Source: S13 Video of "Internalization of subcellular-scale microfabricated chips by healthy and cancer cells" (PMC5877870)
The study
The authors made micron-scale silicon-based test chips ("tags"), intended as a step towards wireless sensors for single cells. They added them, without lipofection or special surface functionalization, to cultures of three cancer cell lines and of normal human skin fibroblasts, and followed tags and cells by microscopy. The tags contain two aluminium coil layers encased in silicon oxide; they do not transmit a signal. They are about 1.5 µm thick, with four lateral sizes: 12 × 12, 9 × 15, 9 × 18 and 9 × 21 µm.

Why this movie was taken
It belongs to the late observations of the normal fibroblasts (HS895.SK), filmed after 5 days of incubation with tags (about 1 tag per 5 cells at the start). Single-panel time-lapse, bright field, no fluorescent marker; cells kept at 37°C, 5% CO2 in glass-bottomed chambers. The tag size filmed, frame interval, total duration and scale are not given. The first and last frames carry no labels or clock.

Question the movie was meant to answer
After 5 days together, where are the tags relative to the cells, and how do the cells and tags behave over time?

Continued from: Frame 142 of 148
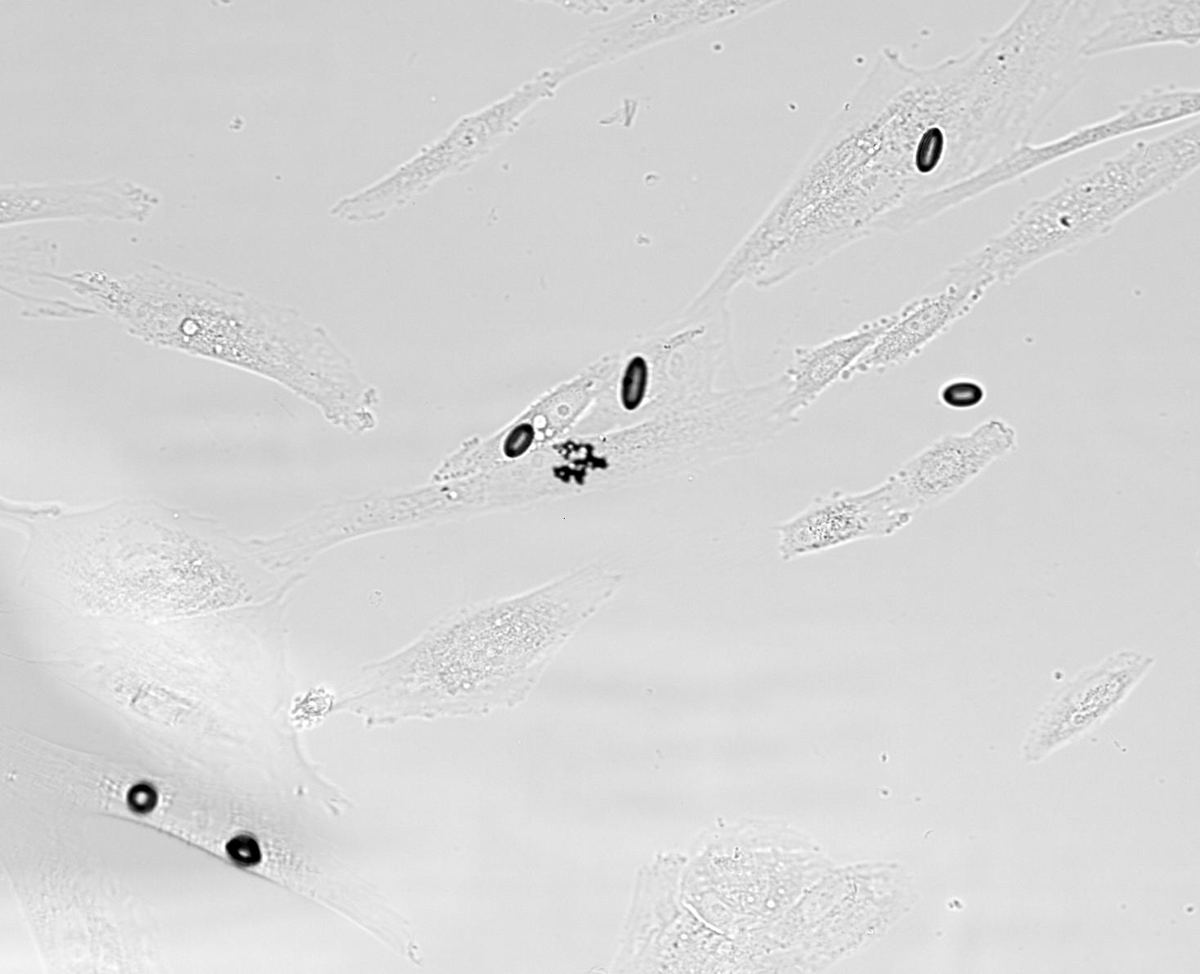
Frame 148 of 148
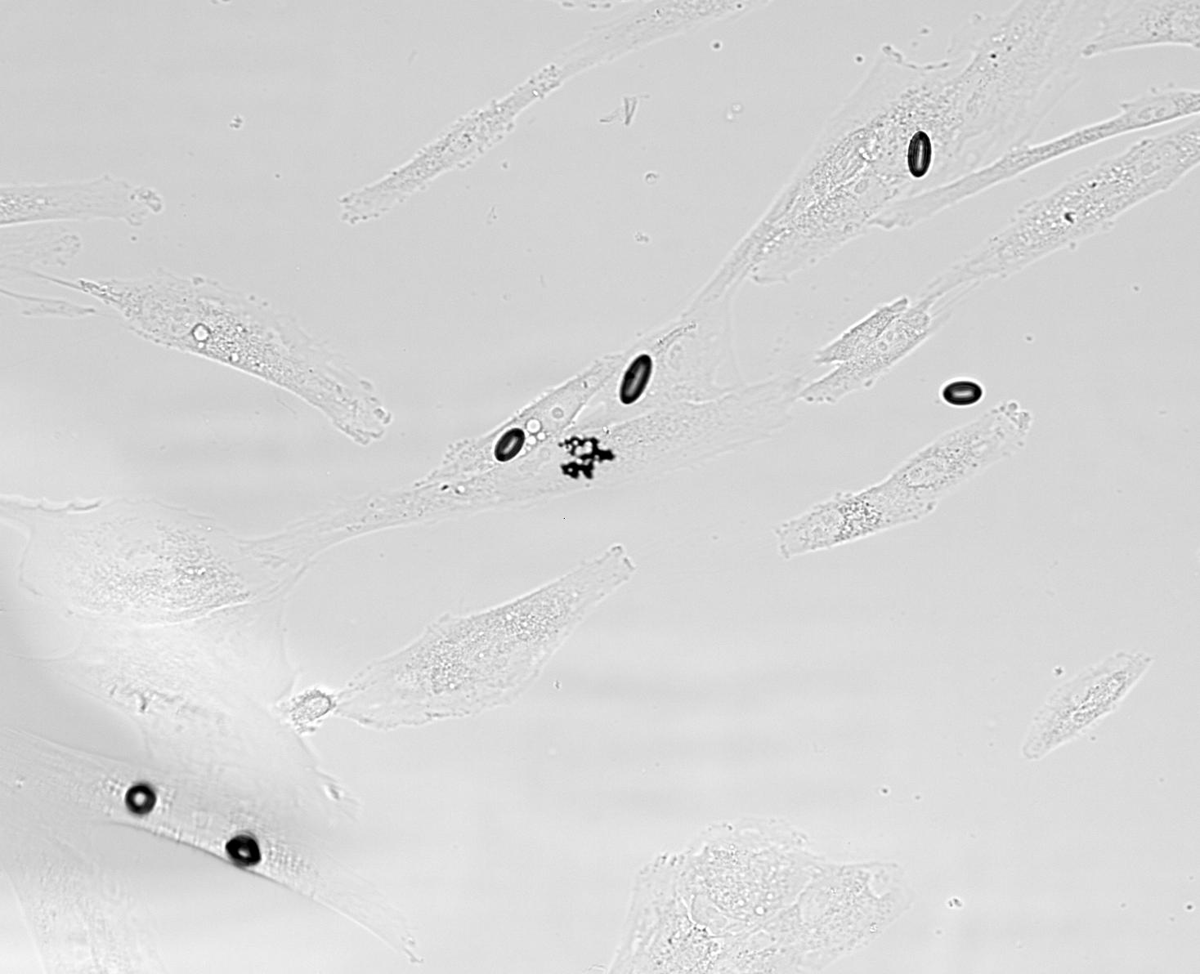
The granular pair changes from a front-and-back chain to a side-by-side overlap. Until frame 146 the front cell stays stretched to the cluster-bearing cell; by frame 147 its tip has shortened, and by frame 148 the two outlines lie abreast with fewer beads along their edges. This fits adhesion release followed by contraction, with one cell sliding over the other.

The compact spindle draws in its side ruffle and now overlaps the narrow fibroblast, whose front advances past the still motionless released tag. The broad cell below extends a ruffled tip, and the left fibroblast moves forward with its vacuole.

The large upper fibroblast's tag turns nearly 30° in plane by frame 146, then swings about halfway back by frame 148, still face-on, so it is free to rotate but not to tip. The angular cell again carries tag, vacuoles and nucleus together, opposite to the intact cluster and lower tag.

Overall, five of six tags remain with motile, spread cells and one was left behind. Tag carriage is therefore compatible with migration here, but bright field leaves uptake versus surface attachment unresolved.

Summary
These fibroblasts probably move by actin-driven protrusion, adhesion to the glass and myosin-driven rear retraction, and their tags mostly travel as passive cargo. At frame 1, six tags lie within the outlines of spread cells. The narrow fibroblast's tag rocks and tumbles from frames 1–49, pivoting at the cell margin from about frame 15. Its host's rear process parts at frames 30–31. At frames 50–51 contact is lost and the tag falls flat on apparently bare glass, where it stays nearly motionless while its host reshapes and crawls.

The other five stay with cells. The paired tags are carried together, but their spacing first narrows (frames 1–25), then widens by nearly half from about frame 70. The angular cell's tag moves with its vacuoles, most clearly after frame 105, while the neighbouring tag follows a different path. That tag, the angular cell's and the large upper fibroblast's turn in plane but stay face-on throughout. One small granular cell rounds up (frame 43), re-spreads, overlaps the cluster-bearing cell, peels off (frame 97), and passes along a broad cell to its far end (frame 128). A compact spindle slides off that broad cell by about frame 84. No division or clear death is seen.

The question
The movie answers partly. Five of six tags stay within cell outlines throughout, moving and turning with spread, motile hosts (frames 1, 51, 105, 148). One is held at a cell edge (frame 22) and dropped at frames 50–51, so not every association lasts. The angular cell's tag is the best candidate for uptake, because it travels with vacuoles and probably the nucleus, but surface attachment could give the same motion.

Bright field cannot show whether tags are inside, and uptake itself was not filmed; in HeLa cells, confocal microscopy was used to establish that silicon-based-process chips were inside viable cells (PMC8446022). One field without a tag-free control, time or scale cannot establish normal speed, long-term health or the fraction of tags taken up.

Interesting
1. The angular cell's tag stays beside the same vacuole group through frame 148, and small clear vacuoles also line the neighbouring tag (frames 108–123). Two other 5-day fibroblast movies of the same study, S14 and S15, whose captions call the tags internalized, show tags against large clear vacuoles. Tags might lie in or near swollen endolysosomes, or both might simply collect near the nucleus. Confidence is high for the association but low for a causal link, since a tagless left fibroblast also has vacuoles. LAMP1 or dextran labelling, confocal sectioning and electron microscopy would test it.

2. Tags may report local forces. The edge-held tag tumbles while attached, and stops once it lies flat on the glass, so its stopping cannot by itself exclude fluid flow. The large upper fibroblast's tag turns about 50° over frames 111–114, just as a neighbour's process reaches it. Confidence is moderate that cells drive such turns, low on the mechanism, with one example of each. Tracking tags with blebbistatin, on fixed cells and under controlled flow would separate these causes.

3. The small granular cell repeatedly rounds, spreads and transfers between neighbours (frames 43–142). It may be a weakly adherent fibroblast that uses larger cells as a substrate. Confidence is high that it is one continuous body and moderate that it is a nucleated cell. Live nuclear and membrane dyes, viability markers and tag-free controls would help.

